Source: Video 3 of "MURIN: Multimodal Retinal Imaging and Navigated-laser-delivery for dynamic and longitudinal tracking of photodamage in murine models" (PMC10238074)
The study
The authors built a system combining optical coherence tomography (OCT), fluorescence scanning laser ophthalmoscopy (SLO) and a steerable 532 nm lesioning laser, and use it to injure and image the retina of living, anaesthetised adult mice.

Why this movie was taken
It records the making of extended laser patches, outlined between vessels on either side of the optic nerve head (ONH). The laser was raster-scanned with 50% spot overlap, 6 mW, 200 ms pulses: 4 pulses per location left of the ONH, 1 per location right. The frames appear to be a single en face SLO view, two channels overlaid: red, 558-706 nm, tdTomato in Müller glia; green, 498-520 nm, the GFP band. Whether this mouse also carries microglia-GFP is not stated. SLO was acquired at 7.8 frames per second; the movie's time step is not given. No clock or scale bar is visible.

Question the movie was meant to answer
What happens to the fluorescence and appearance of the retina during patch lesioning, and does it differ between the two laser doses?

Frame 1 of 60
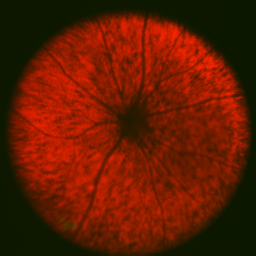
Müller glia span the living mouse retina from the vitreal surface to the photoreceptors, where they buffer potassium, clear glutamate and support neurons and vessels. Their tdTomato forms a nearly continuous sheet here, broken by fine radial streaks that probably mark ganglion-cell axon bundles running between Müller processes toward the optic nerve head. The nerve head is dark, as expected where axons leave the eye and Müller cells are absent. The large vessels radiating from it are dark because blood carries no tdTomato and absorbs light.

The experiment will test how this tissue responds to 532 nm light. In pigmented eyes, melanin in the retinal pigment epithelium absorbs much of that energy and heats the adjacent photoreceptors. tdTomato also absorbs at 532 nm, so dimming could mean bleaching, without glial death.

Left of the nerve head, the glial signal is strong and vessels are continuous. At the far edge of that sector, beside a large vessel, a small patch of glia already shows about five times the GFP-band signal expected from its tdTomato brightness, so exposure may have begun and this may not be an untouched baseline. The sector to the right, between two vessels, is dimmer; earlier exposure, uneven illumination and poor focus cannot be separated in one frame. No microglia are recognisable.

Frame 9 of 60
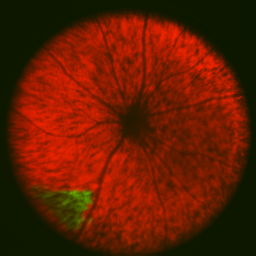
The 532 nm raster is converting the glial signal where it lands: Müller glia in the periphery left of the nerve head lose tdTomato emission and gain GFP-band signal. The treated patch enlarges row by row, with a straight front and an edge that mostly follows the neighbouring large vessel. One small glial spot just across that vessel also turned mixed as the first rows were laid, probably clipped by the beam; other glia beyond it stay bright. This points to direct photochemistry. Microglial entry would be slower; in another mouse laser injury it was seen within a day (PMC12283074).

The new signal keeps the striations of the glial sheet, so it probably comes from tdTomato itself. In wild-type DsRed, a relative, green chromophores normally pass their energy to red ones (PMC2678115), so bleaching the red could unmask green; chemical conversion or heat-induced autofluorescence is also possible. Loss of red therefore does not show glial death.

The retina is also deforming. Untreated glia and vessels shift away from the patch, by about 1% of the field's width beside it and much less at the far side, which uniform eye drift would not do. The exposed tissue may be expanding or its surface rising; a companion OCT movie shows an exposed stretch of retina rising. The sector right of the nerve head has gained no GFP-band signal.

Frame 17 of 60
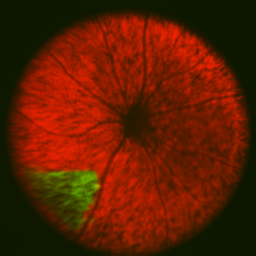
The laser is still converting the Müller glial signal row by row, each row running from the periphery toward the large vessel before the next begins closer to the nerve head. At the advancing end of a row, the glia briefly show weakened tdTomato mixed with new GFP-band signal, then settle into the converted state within a few frames. This supports conversion that follows local light dose, with no wave passing from cell to cell.

Glia treated earlier have not regained tdTomato, and most of their GFP-band signal persists, arguing against a brief reversible dark state of the fluorophore or a passing thermal effect. The oldest glia have nevertheless lost about a tenth of that signal, the first sign that the green-emitting product is not fully stable. A small spot at the vessel margin has held both signals since its row ended; it probably received only part of the dose.

The deformation has grown with the patch. Retina around the bordering vessel has now shifted by nearly 2% of the field's width toward and past the nerve head, while the far right has moved much less. The mechanical effect therefore reaches tissue whose tdTomato is unconverted. The glial striations persist and the vessel remains continuous. The right sector has gained no GFP-band signal but has dimmed slightly, for reasons this view cannot resolve.

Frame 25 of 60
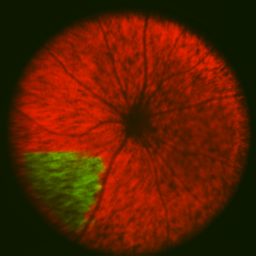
The laser has converted roughly two more rows of Müller glia and is partway through a third, again working from the periphery toward the bordering vessel. The glia at the row's leading end carry mixed tdTomato and GFP-band signal, while those just ahead remain fully tdTomato-bright. Untreated glia ahead of the raster keep their brightness under the same SLO scanning, so the imaging light alone is not driving the conversion.

The mixed spot at the vessel margin has neither completed its conversion nor recovered its tdTomato, which fits a change set by the dose delivered. In the oldest rows the GFP-band signal has fallen by about a fifth since they had formed, and residual tdTomato-band emission is falling too. Untreated glia beside them do not fade, so the altered fluorophore is probably less photostable than intact tdTomato and bleaches slowly under the imaging beam.

The bordering vessel remains continuous and striations run unbroken across the new edge, but the retina is being displaced: that vessel now lies more than 2% of the field's width from its starting place, farther than its own apparent width, and the nerve head has moved about half as far. The push has slowed slightly as the front leaves the first rows behind. The right sector, moved least, has gained no GFP-band signal and continues to dim a little.

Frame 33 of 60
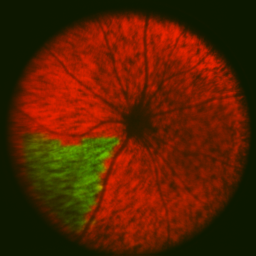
The Müller glia between the two vessels are now largely converted, and the raster has begun to split around the upper vessel where it bows toward the patch. A small block of glia beneath that bend was skipped and keeps its full tdTomato, although converted glia adjoin it below and on both sides. This is the clearest evidence so far that the fluorophore change stays where light lands. The operator's outline probably spares the vessel to avoid haemoglobin absorption and bleeding.

Glia at one row's end near the lower vessel passed from mixed signal to unusually strong GFP-band emission and still outshine the interior, while converted rows lose GFP-band signal as later rows are added. The oldest rows, now far from the laser, keep fading as well, so overlapping spots cannot be the whole cause; bleaching by the imaging beam is more likely.

The displacement does not share this confinement. Tissue on all sides of the newest rows is still shifting, though less than before, and the earliest converted glia have begun to move back toward the periphery, away from the advancing front. A push centred on the newly exposed rows explains this better than eye movement. Both vessels remain continuous, and the right sector has gained no GFP-band signal.

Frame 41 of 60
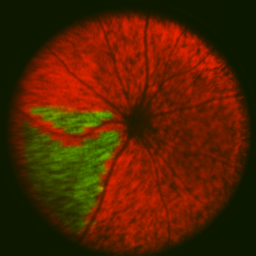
The laser has finished the glia below the bowed vessel and begun converting Müller glia on its far side, so the treated region now extends beyond what looked like its upper border. The new patch starts as a small block in the vessel's concavity and widens row by row. Each row again runs from the periphery toward the nerve head, with mixed tdTomato and GFP-band signal at its advancing end.

Glia along the vessel keep bright tdTomato although treated glia lie on both sides. This makes the earlier skipped block part of a continuous spared margin, supporting deliberate vessel avoidance. It also shows that any heat or diffusible product crossing that narrow strip is too weak to alter tdTomato visibly, though it says little about heating of the deeper pigment epithelium.

Force does cross the strip. As the new patch forms, the older converted patch moves away from it on one side of the vessel and untreated glia move away on the other, so the direction of displacement has followed the laser. Local expansion or elevation of newly exposed retina would do this.

Newly converted glia outshine the older patch, especially at row ends, which fits gradual loss of the green-emitting product after it forms. The vessel remains continuous, without visible narrowing, and the right sector has gained no GFP-band signal.

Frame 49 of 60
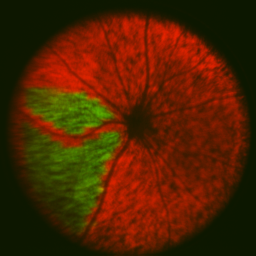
The laser has converted about three more rows of Müller glia above the bowed vessel and is partway through another, still working from the periphery toward the nerve head. Rows now end progressively farther from the nerve head, leaving a stepped strip of tdTomato-bright glia beside the next vessel. The treatment thus respects this second vessel as it did the first.

The newest peripheral glia emit weakly in the GFP band and keep residual tdTomato, largely because their row is still being laid down, as at every earlier row's advancing end. Position adds to this: even settled peripheral glia gained less GFP-band signal for their starting tdTomato than glia nearer the nerve head, so dose, focus or light collection probably falls toward the edge. Age matters as well. The lower patch has lost another 5–10% of its GFP-band signal over this interval while untreated glia nearby hold steady, which supports slow loss of the green-emitting product.

The retina continues to move away from the newly treated rows: the lower patch shifts as a sheet in one direction and glia beyond the upper front in the other. Striations remain visible and both vessels stay continuous through this deformation. The right sector has gained no GFP-band signal, so the doses still cannot be compared.

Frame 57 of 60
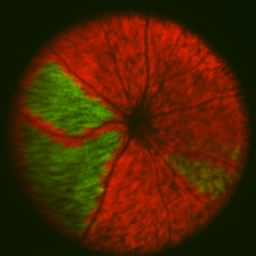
The laser has finished the left-hand patch up to its second bordering vessel and has begun the single-pulse exposure of Müller glia right of the nerve head. There the glia lose only part of their tdTomato and gain a patchy GFP-band signal. It looks weak because this sector began dim: relative to starting tdTomato, the gain is about as large as on the left. One pulse therefore seems to open most of the green emission while leaving more red emission in place. The area grows roughly three to four times faster per frame, fitting the shorter dwell. Treated glia flank a tdTomato-bright strip along a vessel, with the far side just starting to change.

Untreated glia around the new site brighten in the tdTomato band as the laser arrives, while those around the last left-hand rows dim. The 532 nm beam itself probably excites tdTomato around its spot, because single spots in a companion movie give the same brief red halo without matching GFP-band light. Residual tdTomato near the active laser is therefore overestimated.

On the left, the last rows passed through a mixed state before becoming strongly GFP-band positive, and displacement there nearly stopped. Retina around the right-hand patch now begins to shift away from it, weakly, so this dose deforms tissue too. No vessel visibly leaks.

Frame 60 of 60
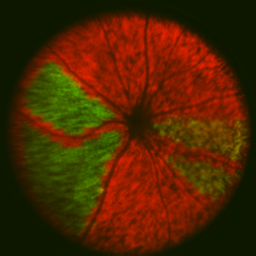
One laser pulse per location leaves Müller glia in a partly converted state that holds over these last frames. The patch right of the nerve head spread over three frames from the vessel toward the next one above, its newest rows shifting toward the GFP band as the front passes. The first single-pulse patch, below the vessel, keeps about three quarters of its starting tdTomato-band signal and has not moved toward full conversion. Four-pulse glia lost about 60% within a few frames. GFP-band gain per starting tdTomato is similar at the two doses, so the extra pulses mainly remove remaining red emission; they may also bleach some green product as it forms.

The mottling largely repeats the texture the tdTomato sheet had before exposure, so it need not mean uneven spot dose.

Untreated glia ahead of the front brightened broadly, even beyond the next vessel, but this glow follows the 532 nm beam, which probably excites tdTomato. It does not explain why the sector started dim, and it inflates residual tdTomato in the newest rows, so absolute left-right brightness remains unreliable.

Surrounding retina shifted slightly away from the single-pulse patches. No vessel visibly leaks and no microglia are recognisable. Cell death and deeper injury remain untested here.

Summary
Müller glia span the retina and support its neurons and vessels; their tdTomato forms a sheet absent from the optic nerve head. At frame 1 this sheet was almost wholly tdTomato-positive, with a faint GFP-band patch marking the start of exposure. Until about frame 54, the four-pulse raster advanced row by row left of the nerve head. Glia lost about 60% of tdTomato emission within a few frames and gained GFP-band signal, passing briefly through a mixed state. By frame 33 most of the first patch was converted; by frame 49 a second lay beyond the bowed vessel, with a tdTomato-bright strip spared along it. Single-pulse exposure on the right, from frame 55, gave mixed signal in two patches by frame 60. Conversion edges stayed sharp and tdTomato did not recover; converted glia slowly faded. Meanwhile the retina deformed, untreated tissue shifting away from each newly exposed area, by about 3% of the field's width beside the left patch. No clock is shown, so times are frame numbers.

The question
Lesioning light reduces tdTomato emission and raises GFP-band emission where it lands (frames 9–60), and displaces the surrounding retina. The doses differ mainly in remaining red: four pulses removed about 60%, one pulse about a quarter in the first right-hand patch (frames 57–60). GFP-band gain relative to starting tdTomato was similar; the right looks weaker largely because it began dimmer. Its mottling mostly repeats texture present before exposure. The size of the dose difference is uncertain: follow-up is short, and the laser adds red glow around its position, explaining the late brightening on the right. Vessels remain continuous without visible leak, and no microglia are recognisable. This view cannot show whether glia or photoreceptors were injured; that needs OCT and later imaging.

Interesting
The GFP-band signal repeats the glial striations, then loses about a third over 40–50 frames while untreated tdTomato beside it does not fade likewise. It could be green-emitting tdTomato, through lost energy transfer or altered chromophores, so lost red need not mean dead glia. I am fairly confident of a tdTomato origin but not the mechanism. Expose tdTomato-negative littermates, measure emission spectra and lifetimes, and pause imaging to test bleaching.

Conversion is confined but deformation is not. Spared glia beside vessels stay tdTomato-bright between treated areas (frames 49 and 60), while the displacement reaches the nerve head and beyond, turns as the laser moves, and appears weakly around the right patch. Eye drift alone would not diverge this way. I am confident of the movement; expansion and elevation cannot be separated en face, though a companion OCT movie shows an exposed retina rising and its outer layers becoming strongly scattering. Record OCT volumes during patch exposure.

One pulse gave nearly as much GFP-band gain per starting tdTomato as four. Green emission may appear early and then bleach as red is removed. My confidence is low, because the sectors differed beforehand. Deliver graded pulses in matched sectors and image with the lesioning laser off.

